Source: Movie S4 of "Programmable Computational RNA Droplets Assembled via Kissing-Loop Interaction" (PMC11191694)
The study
The authors build micrometre-scale condensates from synthetic RNA, with no cells involved. The building block is a branched motif of six RNA strands with four kissing-loop ends that link motifs to each other, plus two toehold-bearing arms, each designed to bind one specific microRNA (m1 or m2). The authors add different inputs and film the condensates, to test the motif as a two-input AND logic gate.

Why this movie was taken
It is the buffer condition of the input series. Only aqueous buffer is added, with no microRNA. The RNA is stained with SYBR Gold, a nucleic acid dye, shown in green; dark areas are the surrounding solution. Single-panel confocal time-lapse at 30 °C in a chamber on BSA-treated glass under mineral oil. The printed clock (h:m:s) runs from 00:00:00 to 01:00:00. Scale bar 50 µm.

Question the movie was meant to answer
What happens to the shape, size, brightness and arrangement of the RNA condensates over time after buffer alone is added?

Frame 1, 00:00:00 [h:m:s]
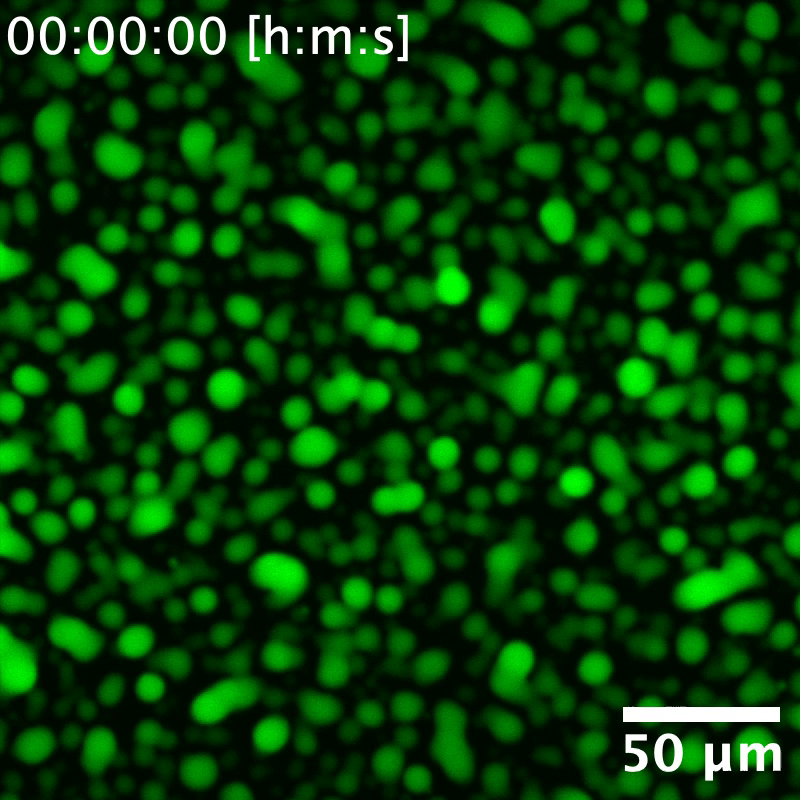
These condensates are a cell-free RNA network: six strands fold together into each branched motif, and its four kissing loops pair with loops on neighbouring motifs. Each loop-loop contact is probably weak enough to break and re-form, but several per motif hold a dense phase together while letting motifs rearrange, so droplets can in principle fuse and round up under surface tension. The two toehold arms are the sensing part. As an AND gate, the motif should presumably come apart by strand displacement only when m1 and m2 both bind, lowering its valency and dissolving the droplet. Buffer supplies neither microRNA, so this run tests whether dilution, handling, 30 °C or time alone destabilises the network.

At time zero the RNA is already condensed. SYBR Gold is concentrated in crowded bodies, mostly about 5–12 µm across (median near 8 µm), with dark solution between them, so little stained RNA appears to remain outside. Many droplets are round, as expected for a liquid, but others are dumbbells, tapered bodies or bent rods, the longest being an elbow-shaped body about 35 µm long above and left of centre. These are probably fusions that have not relaxed, suggesting a viscous network. Dimmer, blurred droplets probably lie partly outside the focal plane, so brightness differences need not mean different RNA density.

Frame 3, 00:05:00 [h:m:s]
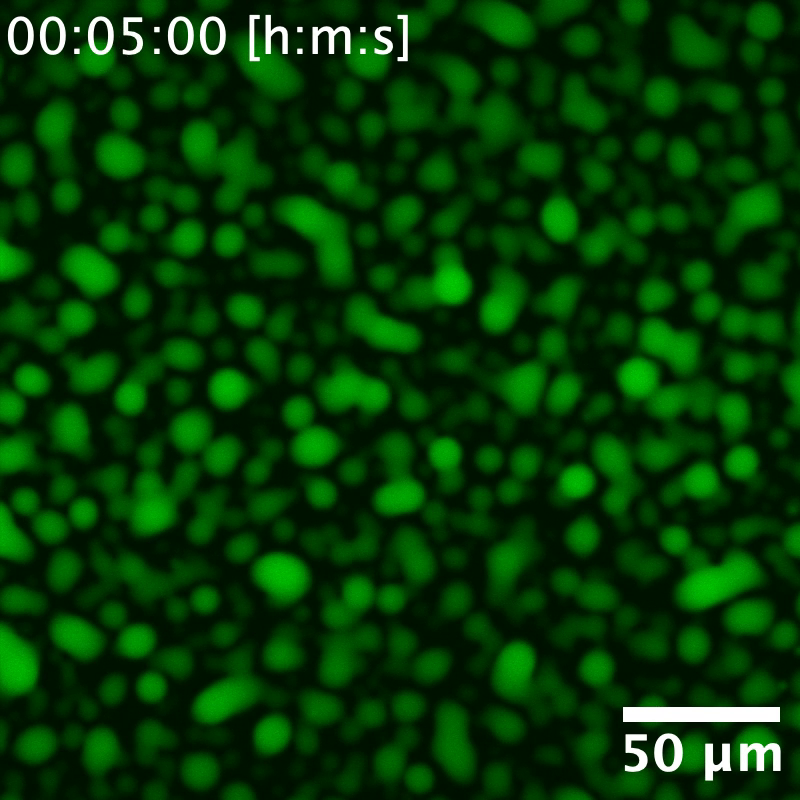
The RNA network is flowing as a viscous liquid: touching droplets merge, and surface tension smooths the joins. A dumbbell about 15 µm long near the centre has lost its waist and become an ellipse, a chain of droplets above it has fused into a smooth rod, and a notched body at lower left has filled its notch and rounded up. This supports the earlier reading of incompletely relaxed fusions. Kissing loops are probably breaking and re-pairing as motifs rearrange, with relaxation over minutes. The long bent body keeps its elbow, as expected if larger droplets relax more slowly.

Fusion is fastest here: the number of separately resolved bodies falls by roughly a sixth. Isolated droplets keep their place and their size to within a few per cent, so buffer has not visibly dissolved the network. Their peak SYBR Gold signal nevertheless drops by about 30%, and signal summed over the plane by about a quarter. Bleaching, dye redistribution or a focus change, since edges also look softer, could explain it. The slightly raised dark level between droplets is not good evidence of released RNA, because it could be a shift in the image baseline. Without shrinkage, the dimming alone is not evidence of disassembly.

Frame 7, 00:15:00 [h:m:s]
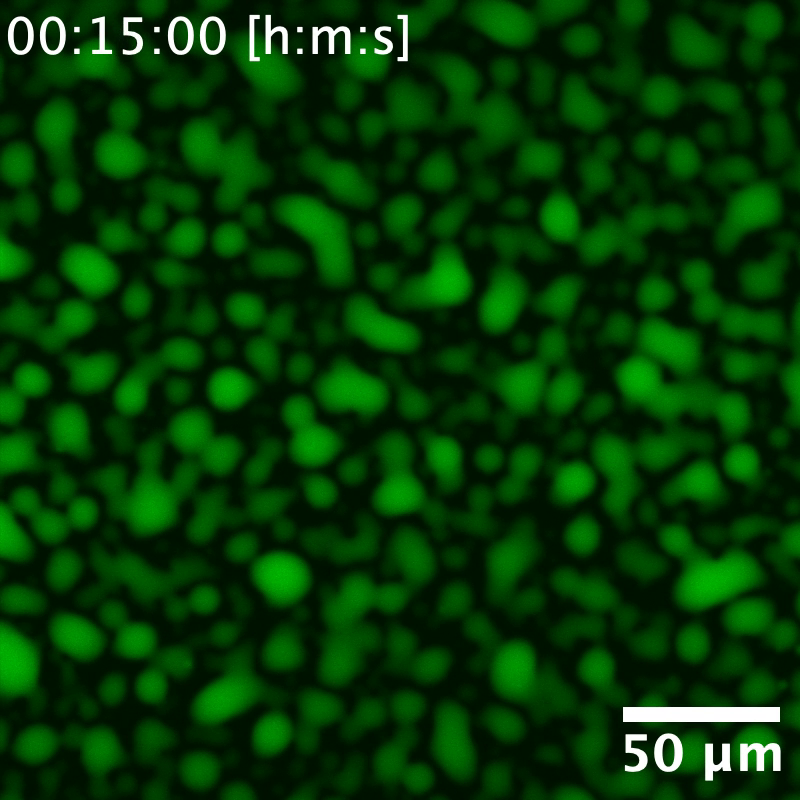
Coalescence now outpaces rounding, so the RNA network stays fluid but many droplets become less round as they take in neighbours. The bright droplet near the centre has joined the dimmer ones above and beside it into a three-cornered body, and a round droplet below it has merged with a small dim neighbour into a teardrop. Right of centre, another bright droplet is now continuous with a dim band beside it. These partners were probably at different heights, which would explain their unequal brightness.

Curvature sets the pace: notches and necks of small bodies fill within 5–10 minutes, as in the two-lobed bodies left and right of centre, whereas the long bent body has shortened by only about 1 µm. Surface tension pulls hardest at sharp curves, and motifs must swap kissing-loop partners to flow. Adhesion to the glass could also slow rounding, since the droplets hardly drift.

Isolated droplets do not shrink. Their cross-sections widen by about 5% while their peak SYBR Gold signal eases slightly and the signal summed over each droplet stays level. That fits droplets flattening or settling, or a small focus change, better than loss of RNA, so time and buffer still show no sign of dissolving the network.

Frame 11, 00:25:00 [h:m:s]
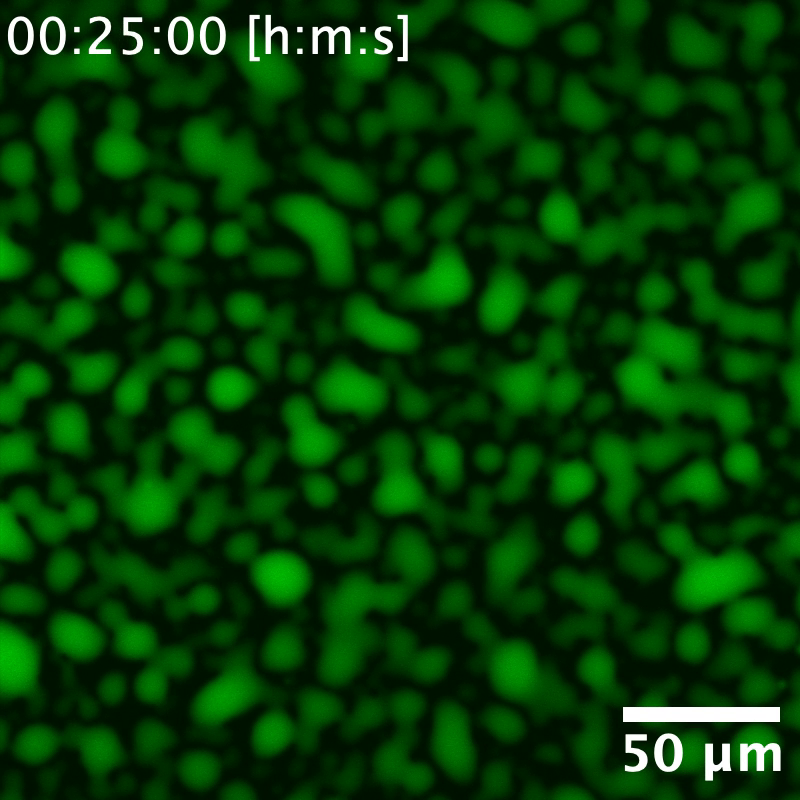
The RNA droplets keep coalescing faster than the merged bodies can round up, so the population is turning from separate spheres into short connected chains; resolved bodies fall by nearly a fifth in these ten minutes. Below the centre, the small droplet capping a larger one has fused with it into a pear, and the two droplets to their left have become a dumbbell whose waist has filled from about 7.5 to 9 µm. At the right edge several droplets have linked into a bent chain. Right of centre, the bright droplet already joined to the dim band has now also linked to the oblong one above it, with a small pocket of solution between the three.

The partners hardly travel before joining. They probably touch by spreading slightly on the glass or settling a little, after which motifs pair kissing loops across the contact; isolated droplets do widen by a further few per cent.

Necks flow, but whole bodies relax slowly: the long bent one shortens by less than 1 µm and the three-cornered one only softens its concave sides. Size-dependent viscous flow could explain this, with pinning to the glass as an additional brake. Slow fusion has a precedent, since droplets of another kissing-loop RNA design relaxed over about three hours (PMC11289419).

Isolated droplets do not shrink and SYBR Gold signal is roughly steady, so buffer still causes no visible dissolution.

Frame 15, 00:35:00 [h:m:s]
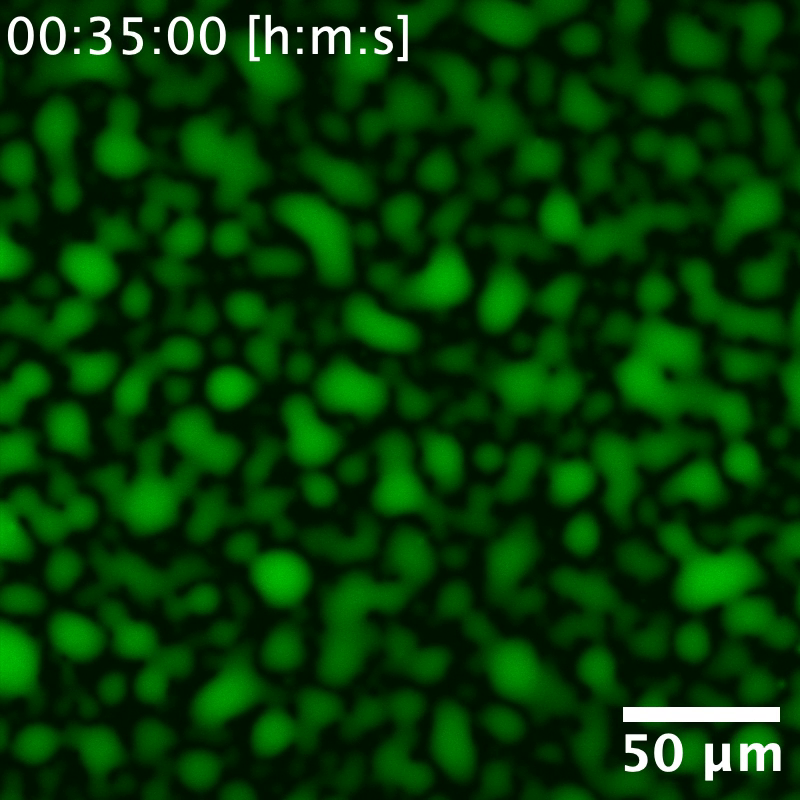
The RNA network is still fluid, but its flow shows mainly as necks between joined droplets thickening while overall shapes change slowly. Right of centre, the join between the bright droplet and the oblong one above it has broadened until the two read as one body, and the pocket of solution beside them has narrowed without closing. To the left of that cluster, two dimmer neighbours have nearly lost the dark gap between them. Left of centre, the dumbbell's waist has filled a little more, to about 10 µm, and the pear below the centre has smoothed its neck. Motifs are therefore probably still exchanging kissing loops, so the network has not stiffened as a whole.

The long bent body shortens by only a fraction of a micrometre and thickens slightly, and the three-cornered body keeps its general form while brightening toward a dim neighbour on its left. This is slow relaxation and not complete arrest. Viscous flow in a large body would do it, and drag or pinning at the glass could contribute.

Isolated droplets do not shrink and hold nearly the same SYBR Gold signal, so buffer still causes no visible dissolution.

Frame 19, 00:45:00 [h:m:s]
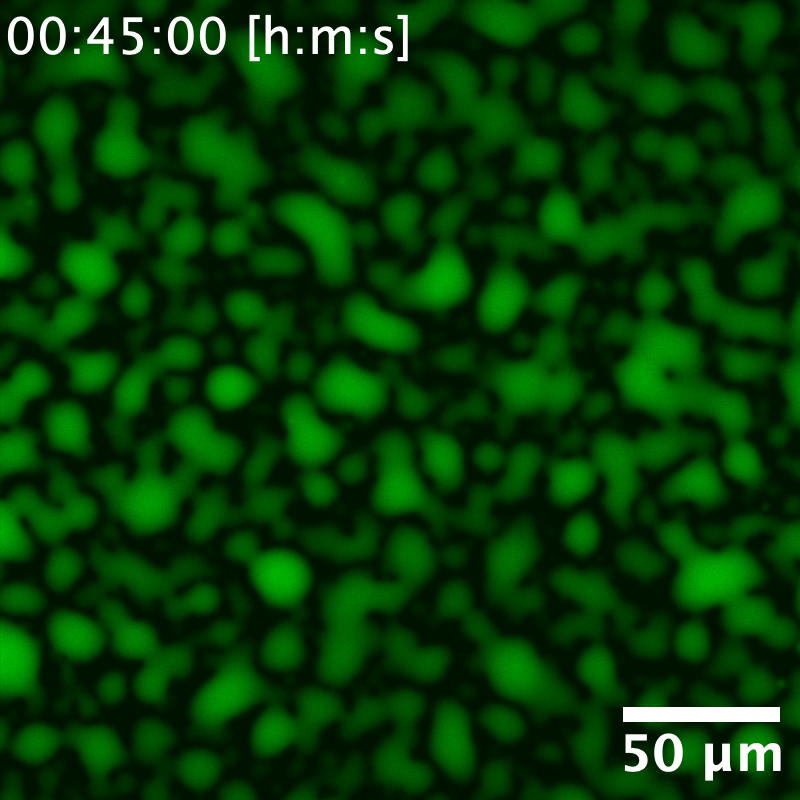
The RNA network is still flowing, more slowly and most visibly where surfaces curve sharply. Right of centre, the fused cluster has drawn further around its pocket of solution, which has shrunk to a small dark spot with a dim rim on its more open side. Surface tension favours filling such a notch, and the motifs probably get there by swapping kissing-loop partners. Because the dim rim may lie above or below the focal plane, the pocket may not be sealed. The paired dimmer neighbours to its left have almost erased the dip between them, and a few adjacent small droplets elsewhere, such as a pair at upper right, remain linked by a shallow waist. Few bodies fuse anew in these ten minutes.

The long bent body goes on shortening and thickening at a barely visible rate, and the three-cornered body is filling the gap toward its left-hand neighbour. Whole shapes are therefore creeping, which fits very slow viscous flow; pinning to the glass could still be slowing it.

Isolated droplets neither shrink nor noticeably lose SYBR Gold signal, so 45 minutes in buffer has produced no visible dissolution.

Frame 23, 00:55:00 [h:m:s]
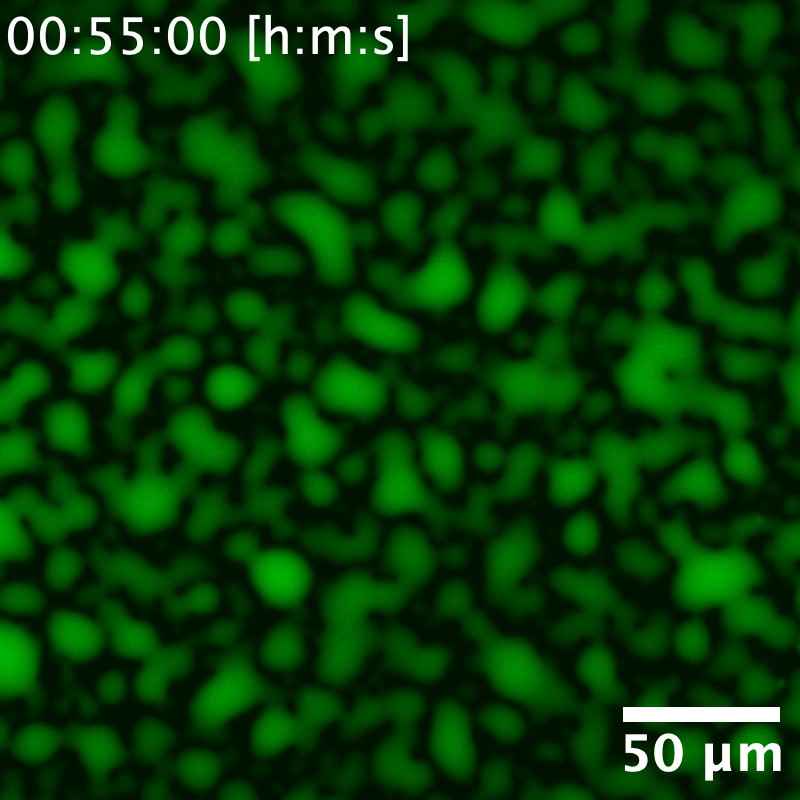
The RNA network keeps rearranging, but change is now only a small fraction of what it was in the first minutes. Right of centre, the fused cluster has filled more of its pocket, leaving a smaller, fainter dark spot. Solution must leave for RNA to take its place, so the pocket is probably still open to the side or out of the focal plane, although seepage through the network is possible. The dimmer pair to the left of that cluster has smoothed its join further, and the linked pair at upper right now reads more as one body. Motifs are therefore probably still swapping kissing-loop partners.

Larger shapes are creeping too. The long bent body has again become slightly shorter and thicker, and the three-cornered body is now almost continuous with its dim neighbour on the left. Very slow viscous flow explains this directly, while pinning to the glass may limit how far bodies can round up.

Isolated droplets do not shrink and keep their SYBR Gold signal. After 55 minutes, buffer, handling and 30 °C have caused coalescence but no visible dissolution, as expected if the gate needs its microRNAs to come apart.

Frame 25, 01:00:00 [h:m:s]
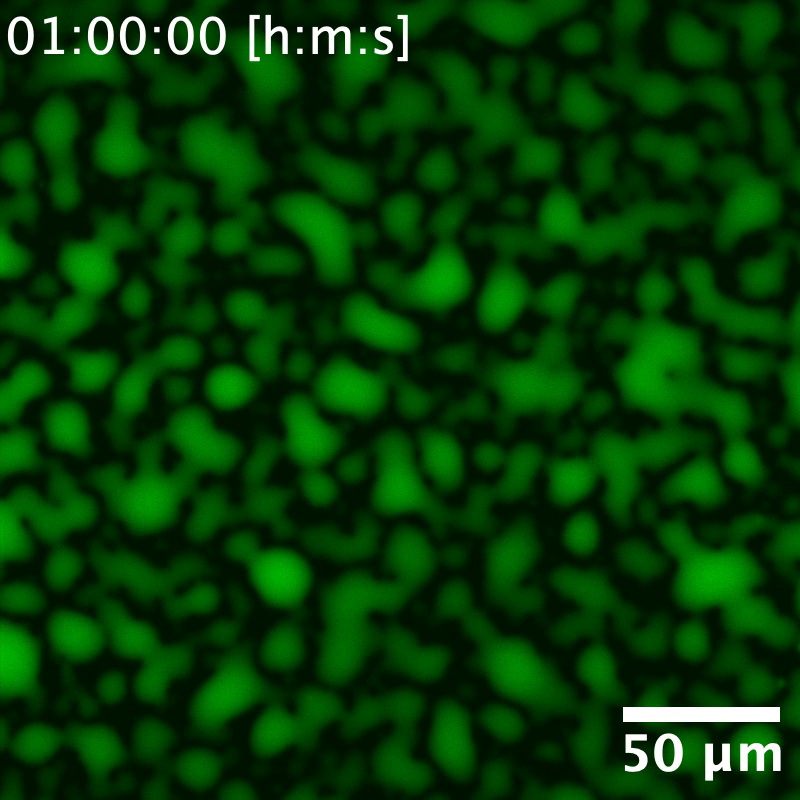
The RNA network barely changes in these last five minutes. The clearest shift is in the fused cluster right of centre, where the pocket of solution has become slightly smaller and fainter. That continues its earlier trend, so some motifs are probably still swapping kissing-loop partners where curvature is sharpest. The long bent and three-cornered bodies hold their outlines over so short a step. Over the hour, however, the bent one has gone from about 35 to 31 µm long and grown thicker, so it is relaxing very slowly and is not frozen in place; adhesion to the glass may add to the drag.

Buffer and 30 °C have let neighbouring droplets coalesce into larger, irregular bodies, with more than half of the fusions in the first 15 minutes. Droplets that stayed isolated never shrank: their cross-sections widened by roughly 10% after the first five minutes, as if they had flattened or settled, though a small focus change could contribute. Almost all the dimming came in the first ten minutes and then levelled off, and no droplet faded away, which argues against progressive disassembly, although a single plane cannot exclude a small loss of RNA. This control shows stability without input; whether both microRNAs are required must come from the other input conditions.

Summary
The condensates are a cell-free RNA network whose motifs are held together by kissing loops. Those contacts probably break and re-form, letting the network flow without falling apart. At 00:00 the RNA was already condensed into droplets, mostly 5–12 µm across, with some dumbbells and bent rods, the longest about 35 µm. By 00:15 surface tension had filled sharp notches and necks, turning a chain of droplets near the centre into a smooth rod, while new fusions made three-cornered and teardrop bodies. By 00:25 neighbours had joined with little displacement into short connected chains. From 00:35 flow showed mainly as necks thickening, while larger shapes relaxed only slowly, and from 00:45 to 01:00 the clearest change was the shrinking pocket of solution inside the cluster right of centre. SYBR Gold signal fell mostly in the first five minutes, then levelled. Without microRNA, the network showed no visible disassembly, consistent with a gate that stays closed without input.

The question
After buffer addition, droplets that stayed isolated kept their position to about 1 µm and did not shrink; their cross-sections widened by roughly 10% after the first five minutes. Neighbouring droplets coalesced into larger, less round, partly connected bodies, so resolved bodies fell by about half, with some 60% of that loss by 00:15. Droplet number fell through fusion and not dissolution: none of about 280 droplets followed from 00:05 lost half its signal. By contrast, in the run filed as the double-microRNA input, droplets hollow out and almost vanish by 00:25. The movie answers clearly for shape and arrangement: 00:00 against 00:15 shows most of the change, 00:35 shows linked bodies, and 00:45 against 01:00 shows the slowdown. It answers only partly for size and brightness, because one focal plane cannot give droplet volume or total RNA, and bleaching is uncontrolled. It cannot test the AND logic. That comparison also depends on input labels inferred from file order, and a run filed as a single input fades and hollows too.

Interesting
First, notches fill within minutes while the long bent body only creeps, from about 33 to 31 µm long between 00:15 and 01:00 as it thickens. Slow viscous flow explains this, and pinning to the glass could add to it. Another kissing-loop RNA design fused over about ten hours, with a relaxation time near three hours (PMC11289419), so slow fusion does not require pinning. I am confident of the creep and unsure how much the glass matters. Compare stronger surface passivation with BSA, and run FRAP at early and late times.

Second, neighbours join almost in place while dense RNA covers more of the imaged plane, from about 39% at 00:05 to 47% at 01:00. Droplets may spread on the glass or settle until they touch, much as cellular condensates wet membranes. Edges soften slightly as well, so a focus shift could account for part of it. I am fairly sure they drift little, but unsure of the cause. Time-lapse z-stacks would show whether contact area grows and height falls.

Third, SYBR Gold dims by about a quarter in the first five minutes without isolated droplets shrinking. All five movies of the series lose about a fifth to over a third in the same step, so it is not specific to buffer. Bleaching, dye redistribution or focus settling after input addition could explain it, and slight RNA release is not excluded; my confidence in any one is low. Image a covalently labelled strand, compare unexposed fields, and measure RNA in the surrounding solution.

